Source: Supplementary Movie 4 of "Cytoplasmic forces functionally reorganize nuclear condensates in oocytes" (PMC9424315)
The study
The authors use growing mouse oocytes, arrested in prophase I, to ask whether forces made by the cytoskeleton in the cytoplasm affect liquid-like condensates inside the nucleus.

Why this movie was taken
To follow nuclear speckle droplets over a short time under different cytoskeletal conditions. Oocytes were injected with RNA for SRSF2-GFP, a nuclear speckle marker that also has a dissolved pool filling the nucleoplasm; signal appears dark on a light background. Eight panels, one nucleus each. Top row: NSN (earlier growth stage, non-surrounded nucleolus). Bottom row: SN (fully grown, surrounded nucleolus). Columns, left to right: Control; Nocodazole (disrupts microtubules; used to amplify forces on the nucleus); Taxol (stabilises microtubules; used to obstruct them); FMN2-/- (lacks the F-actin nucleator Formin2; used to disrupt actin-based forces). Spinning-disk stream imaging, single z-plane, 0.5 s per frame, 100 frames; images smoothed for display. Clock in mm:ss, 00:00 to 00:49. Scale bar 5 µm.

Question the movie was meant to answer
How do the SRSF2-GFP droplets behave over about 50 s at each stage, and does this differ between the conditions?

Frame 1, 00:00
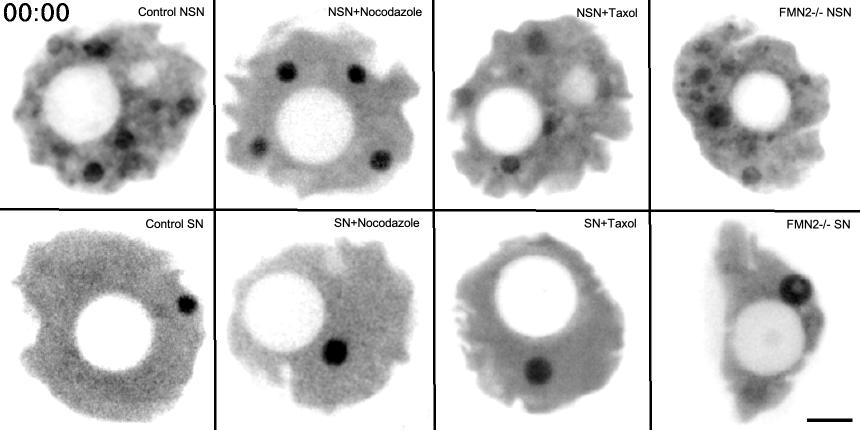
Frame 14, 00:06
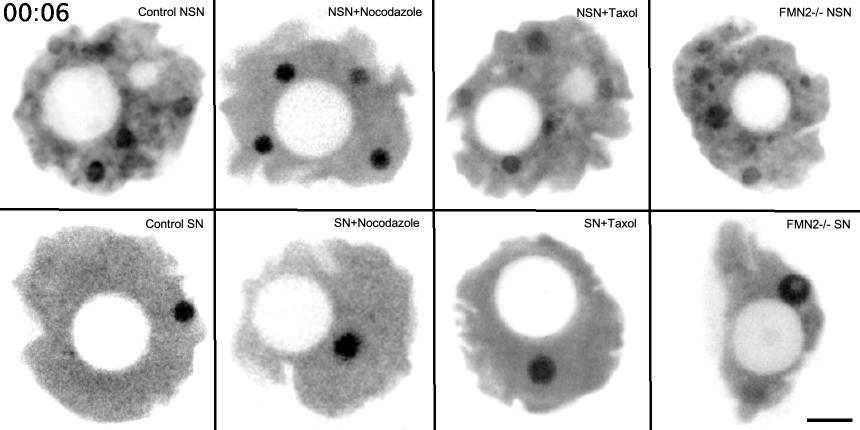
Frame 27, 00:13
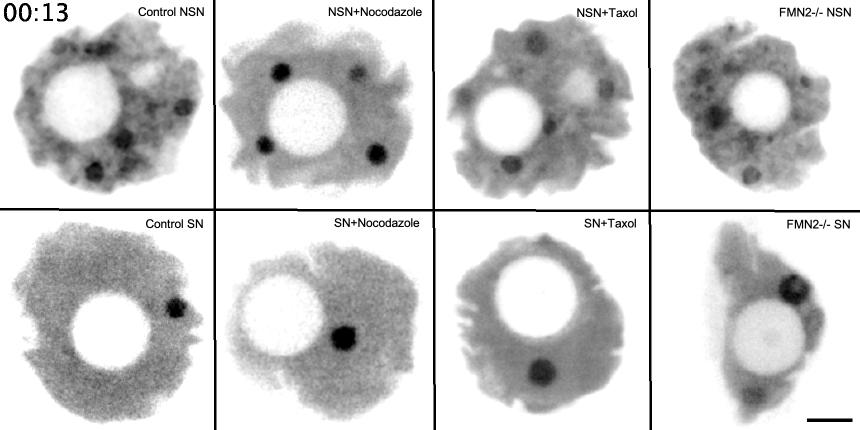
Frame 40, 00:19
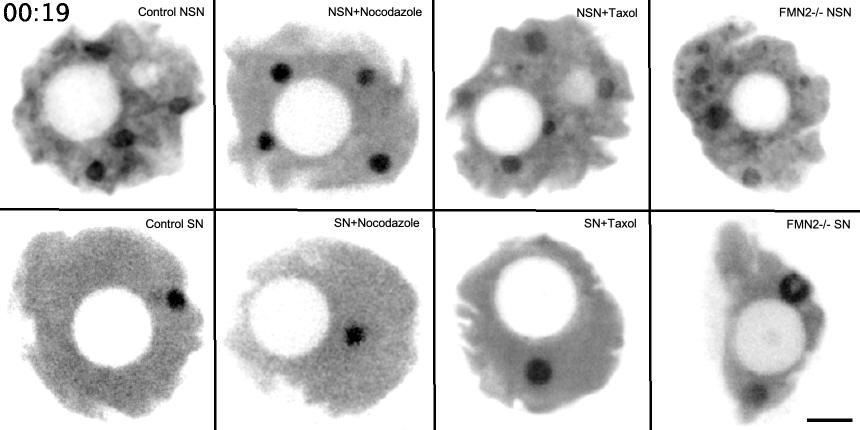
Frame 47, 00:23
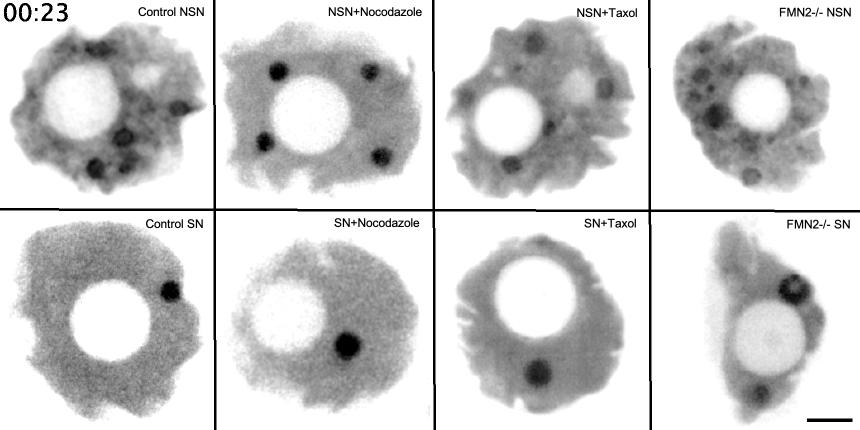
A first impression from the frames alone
The nucleus may rock about the nucleolus: droplet and cleft swing out and back together while droplet-nucleolus distance stays nearly constant. The notes read the droplet's path as nucleoplasmic flow past the nucleolus. Rough by-eye positions suggest another motion. From 00:00 to 00:28 the droplet keeps almost the same distance from the nucleolus centre (about 7 µm, varying by less than about 10%). Its bearing swings by about 20 degrees until roughly 00:19, then returns almost to its start by 00:28. The envelope cleft swings about 15 degrees in the same sense and also returns. This fits back-and-forth rotation of the nucleus and its contents about an axis near the nucleolus, not one-way flow. After about 00:33 the droplet-cleft angle shrinks, so remodelling or tilt then dominates. If real, much of the displacement credited to internal stirring is whole-nucleus rotation. A droplet held at fixed distance by perinucleolar chromatin is another option.

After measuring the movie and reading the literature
Droplet swings out more than nuclear outline does
In one drug-treated mouse egg nucleus (1 of 1 examined) a speckle droplet swings about 24 degrees around the nucleolus and back within half a minute; on the way out the nuclear outline does not carry it, while on the way back a shared turn of the nucleus cannot be ruled out.

First, what cannot be tested. The decisive experiment, labelled chromatin or lamina followed in 3D, is not in this movie, and envelope features may re-form rather than move. Only one nucleus and one droplet show the event; the three other movies opened cannot test it.

The droplet's motion is real. Over frames 1-57 it stays 7.42 ± 0.16 µm from the nucleolus centre while its bearing goes from 37.8° to 13.3° and back to 37.4°. The upper cleft swings the same way by about 23° but returns only partly, with a one-frame jump in the panel at frame 43. Constant distance says little: over so short an arc a straight sideways path fits as well as a circle.

If the nucleus rocked as one body, its outline would turn with the droplet. On the way out it does not. Registering the outline from frame 2 to 38 gives 5-10° against the droplet's 22.6°, and 2.24-2.36 of 2.52 µm of droplet displacement remains in 4 of 4 fits; the same method recovers an imposed 20° turn. Individual landmarks agree: while the droplet's bearing falls 15-18°, the lower cleft and upper-right corner turn the opposite way.

The return is less clear, and this counts against my reading. Three of four outline fits from frame 38 to 57 turn 13-19.5° with the droplet's 24.2°, though 1.74-2.89 of 3.29 µm remains. These fits misplace the nucleolus by 0.9-1.5 µm, one failed outright, and they cross the jump. Two weak texture matches in the return also turn with the droplet. A shared turn on the way back therefore stays open.

Depth adds to this. The droplet fades at the extreme of its swing while the nucleolus keeps its size, so the motion is three-dimensional; tilt is a serious rival.

The other nocodazole nucleus, NSN, has three droplets whose bearings change by -6.5, +13.9 and -21.5°, so it does not turn as a body, although one pair of droplets is partly correlated.

The paper's Fig. 2f and Supplementary Figs 5 and 6 plot droplet tracks and diffusion without rotation. Short tracks were taken after StackReg realignment with an unstated transform, so some rotation may already be removed from the published values. Correcting nuclear tracks for rotation is established in other cells (PMC535927).

I conclude that the excursion is real, that rigid rocking does not explain its outward half, and that its return is undecided. What moves the droplet is inferred, not seen.

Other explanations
1. In-plane rigid rocking as the main cause of the swing both ways, about 12%. For: full droplet return, constant distance (weak), cleft in the same sense, outline turn on the return. Against: outward outline turn is less than half the droplet's and removes at most 11% of its displacement; 2 landmarks turn the other way.
2. Tilt about an in-plane axis, or z shift, projected into one plane, about 18%. For: droplet leaves and re-enters focus at the extreme; two one-frame jumps; later nucleolus shrinkage. Against: nucleolus radius is steady while the droplet fades, so not a simple focus change; tilt about the nucleolus remains open.
3. Interior (perinucleolar chromatin, droplet) turning inside a slipping envelope, or a tethered droplet, about 10%. For: constant radius; envelope need not follow. Against: nucleoplasm texture registration gave 0° in 12 of 17 frame pairs, ±2° in 3 and +6° in 2; synthetic ±12° recovered. The two +6° pairs fall in the return and match the droplet's sense (+8.3, +7.0°), at low correlation (0.23-0.24 versus 0.18-0.20 at zero). Texture may contain static or mask-edge signal, so this is weak evidence.
4. Artefact: droplet path is smooth with no duplicate frames, so not its cause; the cleft's return is affected by the jump at 43.

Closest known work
PMC9424315 (source, opened) is the nearest: same nuclei, droplet motion amplified by nocodazole and read as active diffusion; it does not separate whole-nucleus rotation. Left over here: an outline-based check of one nucleus.
PMC535927 (opened, passages): nuclear-particle tracking that removes nuclear translation, rotation and deformation; same caution, not in oocytes.
PMC7054987 (opened, passages): active diffusion and nucleus centring in mouse oocytes; rotation not in the passages returned.
The paper's ref. 11 (nuclear agitation, nucleolus mobility) was not found or opened. Searches for oocyte nuclear rotation gave no direct match, which is not proof of absence.

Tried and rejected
First disk fit of the nucleolus, imprecise in radius, replaced by an edge fit. Free circle fit to the droplet path ran to an unbounded radius, i.e. a straight line. Texture registration kept only as weak evidence. 'Bottom tip' and late 'corner' tracks merged with other features, dropped. Contour correlation about the centroid gives about -14° cumulatively with no net return by step-wise summing, but +6° when frame 57 is compared directly with frame 2 at r 0.36: inconsistent, not relied on. My earlier upper limit of 'a third to a half' is withdrawn: it does not hold for the return.

